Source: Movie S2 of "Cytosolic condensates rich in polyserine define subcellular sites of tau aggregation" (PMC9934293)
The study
The authors use human HEK293 tau biosensor cells, which carry CFP- and YFP-tagged fragments of tau (K18, P301S), and ask how the RNA-binding proteins SRRM2 and PNN, normally found in nuclear speckles, come to be associated with tau aggregates. They tag the proteins at their own genes and film living cells.

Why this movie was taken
It is part of the basic description of where SRRM2 is found in living cells. SRRM2 made from its own gene carries a Halo tag labelled with a fluorescent dye (magenta in the frames; the caption calls it red). Blue is the DNA stain, taken to be Hoechst as in the paper's other live imaging. The caption mentions no tau channel and does not say whether tau seeds were added. Single panel, 61 frames. A clock starts at 00:00, but its units and the frame interval are not stated for this movie. Scale bar 5 µm.

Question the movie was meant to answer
Where is SRRM2 in the cell, and does its distribution change over time?

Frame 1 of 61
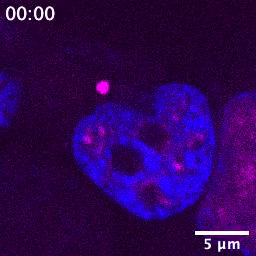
SRRM2 is a large, mostly disordered protein that binds splicing factors and, in other work, acts with SON as a scaffold of nuclear speckles (PMC7671692). These membraneless condensates sit in the DNA-poor spaces between chromatin, where they store and supply pre-mRNA processing factors and exchange molecules with the nucleoplasm. Because the Halo tag is on SRRM2's own gene, its signal should report the protein at near-native levels. The movie asks whether SRRM2 stays in the nucleus or also gathers elsewhere, as it would have to if it is to meet cytoplasmic tau.

The central cell is in interphase, with decondensed chromatin in an indented nucleus and large DNA-poor holes that are probably nucleoli. SRRM2 forms small, irregular speckles where DNA stain is weaker, some beside those holes, over a faint nucleoplasmic pool. The neighbouring nucleus has a stronger, more diffuse SRRM2 signal, perhaps from higher expression or a different focal plane.

SRRM2 signal is also concentrated in one round body about 1.2 µm wide, outside the nucleus and brighter than any speckle. Its rim shows no DNA stain above background, but its centre is clipped in the merged display, so DNA there cannot be judged. It is probably cytoplasmic, though no cell border is visible. It could be an SRRM2 condensate, protein held on a tau aggregate, or trapped dye; without a tau channel, this frame cannot decide.

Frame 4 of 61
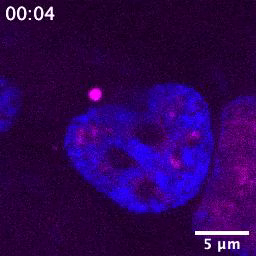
SRRM2 keeps the same two-compartment pattern: speckles inside the nucleus and a compact body outside it. The main speckles can still be recognised in their places within the chromatin, as expected if surrounding chromatin confines them even while their proteins exchange. The left pair dims and a speckle on the opposite side sharpens, but a nucleolus-like hole also shrinks and the nuclear outline changes, so the nucleus has probably tilted or shifted through the focal plane. This is weak evidence for SRRM2 moving between speckles.

The body outside the nucleus shifts by about 1 µm while staying round and similar in size. Neighbouring nuclei shift partly the same way, so much of this is probably field or whole-cell movement, not directed transport. It neither fuses with the nucleus nor sheds visible material.

A much fainter SRRM2-positive spot is now visible just outside the nuclear edge in the last two time points. It may be a second, small cytoplasmic focus entering the plane; nothing shows it leaving the nucleus.

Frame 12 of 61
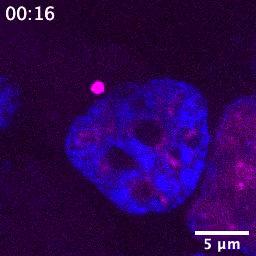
SRRM2 holds its two-compartment distribution while the nucleus turns or deforms around it. The indentation between the lobes fills with weakly stained chromatin, probably because a different level of a folded nucleus enters focus; real unfolding of the envelope could add to this. One nucleolus-like hole shrinks and reopens along the way, which also favours a changing optical section.

The speckle between the two right-hand chromatin masses persists, now more elongated, while the left pair fades. A small speckle near the lower edge, present at the start and fainter since, sharpens again in about the same place. These changes fit speckles passing through focus at least as well as exchange or assembly. The neighbour's SRRM2 now resolves into distinct speckles over its diffuse pool, so focus explains part of its earlier smooth look.

The extranuclear body stays compact and bright, moving about 0.7 µm roughly along with the upper nuclear edge, which suggests shared cell movement. It gains no visible material from the nucleus. The faint spot beside the nucleus lasts only the first few time points before it is lost from view, so its identity remains unresolved.

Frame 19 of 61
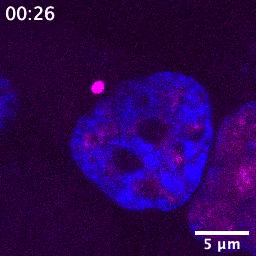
SRRM2 keeps its two-compartment pattern, and its nuclear speckles seem to occupy lasting sites. The left pair, which had faded, becomes distinct again early in this interval and persists, in about the same place relative to the chromatin. This favours speckles returning to focus over loss and new assembly, though real changes in SRRM2 content are not excluded. The speckle between the right-hand chromatin masses goes from elongated to compact while staying beside the same small DNA-poor gap. The neighbour's two bright foci blur, separate and blur again, so their present merged look is probably focus, not fusion.

The extranuclear body begins to lose its round shape: from about 00:20 it is oval, up to about 1.3 times as long as wide, and only slightly rounder at the end. It stays bright, so this is a change of shape or of the side in view rather than of SRRM2 content.

The central nucleus and its nucleolus-like holes end about 0.4–0.6 µm further along, away from the body, whose net position barely changes. The neighbouring nuclei do not move in the same way, so this is not simply field drift. The body is therefore not rigidly coupled to the nucleus, which weakens the earlier shared-movement reading. No SRRM2 transfer between them is visible.

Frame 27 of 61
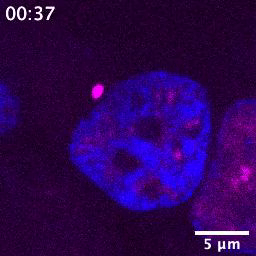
SRRM2 stays divided between nuclear speckles and the extranuclear body, and the body becomes more oval. The elongation that began in the last interval strengthens, from about 1.2 to 1.4 times as long as wide, leaving it about 1.4 by 1.0 µm. It shifts about 0.3 µm overall, and the once-shallow nuclear margin beside it fills out, narrowing the gap. Its long axis lies roughly along that margin, so a soft condensate might be deforming against the nucleus. A stiff, non-spherical aggregate turning in the cytoplasm would look the same, so shape alone does not show that the body is liquid. It neither divides nor visibly exchanges SRRM2 with the nucleus.

Inside the nucleus, the right-hand speckle keeps its place beside the small DNA-poor gap. The left pair blurs into diffuse signal, while a faint streak near the upper edge resolves into two small foci by the end. The neighbour's main focus also sharpens again. With the nuclear outline still changing, these are more likely speckles crossing the focal plane than SRRM2 redistributing.

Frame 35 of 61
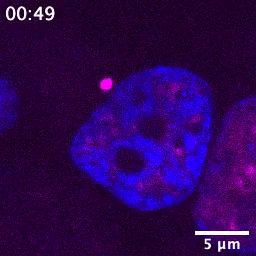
SRRM2 keeps its two-compartment pattern while the extranuclear body rounds up again, from an oval to about 1.2 µm across, mostly in the second half of this interval. The body slides about 1 µm along the upper nuclear margin, whereas the nucleolus-like holes and right-hand speckle shift only about 0.2–0.4 µm, so it moves partly independently of the nucleus. Because it rounds while still close to the margin, simple squeezing against the nucleus now looks less likely. A liquid-like condensate could be relaxing under surface tension, but a firmer, irregular aggregate could be turning. The body neither splits nor visibly exchanges SRRM2 with the nucleus.

Within the nucleus, the right-hand speckle persists beside its DNA-poor gap. The upper foci blur into a diffuse patch and faint foci return on the left. The lower-left nucleolus-like hole widens while the lowest of the three holes fills with stained chromatin. Nucleoli would not plausibly vanish this way in interphase, so a changing focal level is likelier than speckles assembling or dissolving.

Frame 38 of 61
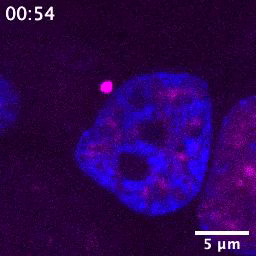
SRRM2 keeps its two-compartment pattern, and the speckles in the central nucleus travel with the chromatin around them. Fairly steadily over the interval, the lower-left nucleolus-like hole and the right-hand speckle shift about 0.5–0.6 µm away from the upper nuclear margin, and the speckle stays beside its small DNA-poor gap. The neighbour's main focus barely moves, so this is movement of this nucleus or cell rather than field drift. A notch also sharpens between the left lobe and the upper margin, through shape change or a new optical level.

The largest change in nuclear SRRM2 is near the upper margin, where the patch becomes a compact focus with a bar extending along the nuclear edge, together about 4 µm long. Below the lower-left hole, faint signal resolves into two small foci flanking a DNA-poor region, then softens slightly. Both changes could be speckles entering focus as the nucleus tilts, and they do not establish new assembly.

The extranuclear body shifts only about 0.3 µm, in the same general direction, and stays about 1.2 µm across and nearly round. Its SRRM2 remains concentrated there, with no visible exchange with the nucleus.

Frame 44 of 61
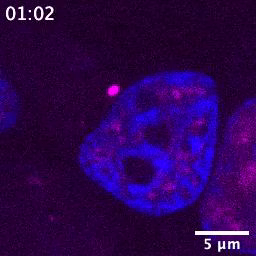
SRRM2 keeps its two-compartment pattern, and this time the extranuclear body moves with the nucleus. It shifts about 0.7 µm and the nucleolus-like holes about 0.5–0.6 µm, in roughly the same direction. The right-hand neighbour partly follows but the left one does not, so whole-cell or local tissue-like movement is more likely than transport of the body alone. The body stays nearly round until the last time point, when it looks smaller and oval; one frame cannot separate shrinkage from tilt or focus.

Inside the nucleus, SRRM2 along the upper margin stays a compact focus with a bar beside it, which brightens and reaches about 5 µm in all. It may be several speckles lined up under the nuclear edge. The right-hand speckle, until now the most persistent, spreads into faint, diffuse signal soon after the interval starts, while the left focus and the two foci below the lower hole remain distinct and the neighbour's main focus blurs. Different speckles sharpening and blurring together make a changing focal level likelier than transfer or dissolution.

Far from the nucleus, a faint SRRM2 patch and a tiny spot recur over the last few time points, and another tiny spot is just visible off the left notch at the end. They may be minor cytoplasmic foci, but are not seen leaving any nucleus.

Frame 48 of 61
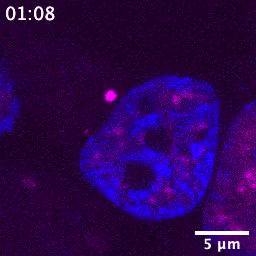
SRRM2 stays divided between nuclear speckles and the extranuclear body, which again travels with the nucleus: both shift about 0.5 µm in nearly the same direction, mostly in the later steps. The right-hand neighbour moves as far and the same way, while the left nucleus moves much less, so a local group of cells is probably moving together, rather than the body being transported on its own.

The body rounds up over two time points but then looks smaller, about 1.0 µm, and its summed SRRM2 signal falls by almost a fifth. A soft haze surrounds its core, so it is probably slipping partly out of focus. Real SRRM2 loss is not excluded, although the nucleus gains no visible signal.

In the nucleus, the left focus and the two foci below the lower nucleolus-like hole keep their places in the moving chromatin. The SRRM2 bar along the upper margin persists at about 4–5 µm, breaking into several foci and then showing one bright spot again. The neighbour's main signal resolves into several foci. All this is consistent with changing focus.

A small SRRM2 spot beside the left notch recurs and ends clearer, closer to the nuclear edge as the notch becomes shallower. It may be a second cytoplasmic focus, but no exit from the nucleus is seen. The faint distant patch persists; the tiny spot near it is lost.

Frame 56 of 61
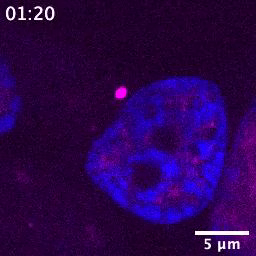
The cell's two SRRM2 compartments keep moving together: the extranuclear body shifts about 1 µm and the nucleolus-like holes about 0.6 µm in the same general direction, mostly in the second half. The small spot beside the left notch, now fainter, shifts about 0.7 µm with them, which supports a second focus in this cell's cytoplasm. The right neighbour moves about as far the same way, but the left one barely moves and the faint distant patch drifts the other way. So neighbouring cells are probably moving together, not the whole field, and that patch may belong to another cell. A tiny spot reappears below it.

The body looks smallest in the first half, about 0.9–1.0 µm inside a soft haze, then partly regains its size and brightness, as expected if it dips out of focus and returns. It becomes slightly oval again early on and stays so, without splitting or visible exchange with the nucleus. Repeated rounding and elongation fits either a soft condensate or a turning, irregular aggregate.

Inside the nucleus, the SRRM2 bar along the upper margin shortens and, at the last step, fades to a diffuse patch. The two foci below the lower hole blur and then return in the same chromatin setting, favouring focal change over disassembly. The right neighbour's foci also blur and partly leave the field.

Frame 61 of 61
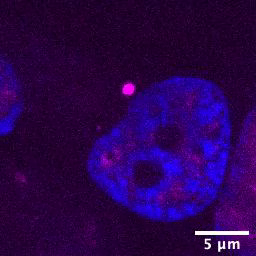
SRRM2 ends the movie in the same two compartments: faint nuclear speckles and one much brighter extranuclear body. The body rounds up again and returns to about 1.1–1.2 µm, close to its starting size and summed signal, so its earlier shrinkage was probably a change of focus rather than lasting loss of SRRM2. Its elongation is likewise reversible, which still fits either a soft condensate or a turning aggregate. It shifts about 0.8 µm, mainly in the first and last steps, while the nucleolus-like holes move only 0.2–0.4 µm, so it is again only loosely coupled to the nucleus. The small spot beside the left notch moves about 0.5 µm the same way and ends sharper, supporting a second cytoplasmic focus.

The left-lobe SRRM2 condenses into a brighter focus beside a small DNA-poor hole in the last two time points, while signal around the right-hand gap fades. The notch also deepens, so changing focus or nuclear shape remains likelier than transfer between speckles.

Overall, the body persists without visible fusion, splitting or trade with the nucleus. Its origin, tau content and molecular turnover remain untested here.

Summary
SRRM2 is a largely disordered speckle scaffold that, in other work, concentrates splicing factors in DNA-poor nuclear spaces. Here, from 00:00, it forms small interphase speckles over a faint nucleoplasmic pool, plus a much brighter body about 1.2 µm wide outside the nucleus, probably in the cytoplasm. By 00:26 the nuclear indentation has largely filled, while speckles fade and return at similar chromatin sites. One of three nucleolus-like holes later disappears, and an SRRM2 bar 4–5 µm long comes and goes under the upper nuclear edge (about 00:52 to 01:18). All this favours a nucleus shifting through focus over speckle disassembly.

The body becomes oval from about 00:20 and is rounder again by 00:49, having slid along the nuclear margin. From about 01:02 a small second SRRM2 focus sits near the left notch, and by 01:08 the body is travelling with the nucleus and the right-hand neighbour. It looks smaller and hazier around 01:07–01:15, then recovers, probably a dip out of focus. By the end (about 01:27, extrapolated because the last frame has no clock), the body has moved about 2.4 µm and the nucleolus-like holes 1.5–2.3 µm in broadly the same direction, only loosely together, and the notch is back. The body never visibly fuses, splits or exchanges SRRM2 with the nucleus. Clock units are unstated.

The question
The movie answers partly. SRRM2 clearly occupies nuclear speckles, a diffuse nuclear pool and a persistent extranuclear body, seen in frames 1, 19, 35, 48 and 61. Frames 48 and 61 also show a fainter focus that probably lies in the same cell's cytoplasm. This two-compartment distribution does not visibly change; positions, shapes and speckle sharpness do, mostly as expected from cell movement and focus.

Slow or balanced exchange would be missed, especially because the body's centre is clipped at full brightness in every frame, which also hides any DNA stain there. With no cell-border, tau or dye-only control, the movie cannot show how the body formed, whether it contains tau, or whether its signal is all intact SRRM2.

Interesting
1. The body elongates and rounds again. It could be a soft condensate or a turning, irregular aggregate. The shape change is fairly certain; its cause is not. Photobleaching half the body and fast three-dimensional imaging would separate mobile contents from rotation.

2. The body stays within about a micrometre of the nuclear edge yet slides along it, and a smaller focus persists nearby. In other work, cytoplasmic SRRM2 assemblies form either during mitosis, as mitotic interchromatin granules, or independently of it, as cytoplasmic speckles (PMC12934672). The mitotic granules normally disappear in late telophase (PMC8437436). In Movie S1 of the same paper, however, a round SRRM2 body that arises around division stays beside the re-formed, SRRM2-filled nuclei, and tau signal appears inside it only later. So a body like this one need not contain tau. Which kind it is here is a guess, as is any hold by the cytoskeleton or centrosome region. Imaging through the preceding division, with a tau channel, would test this.

3. The right-hand neighbour keeps a stronger diffuse nuclear SRRM2 pool even when its speckles are sharp. Its expression, cell-cycle stage or SRRM2 partitioning may differ. The difference is moderately certain, given one optical plane and one such cell. Whole-volume measurements with a cell-cycle reporter, across many cells, would show whether pool size relates to cytoplasmic bodies.

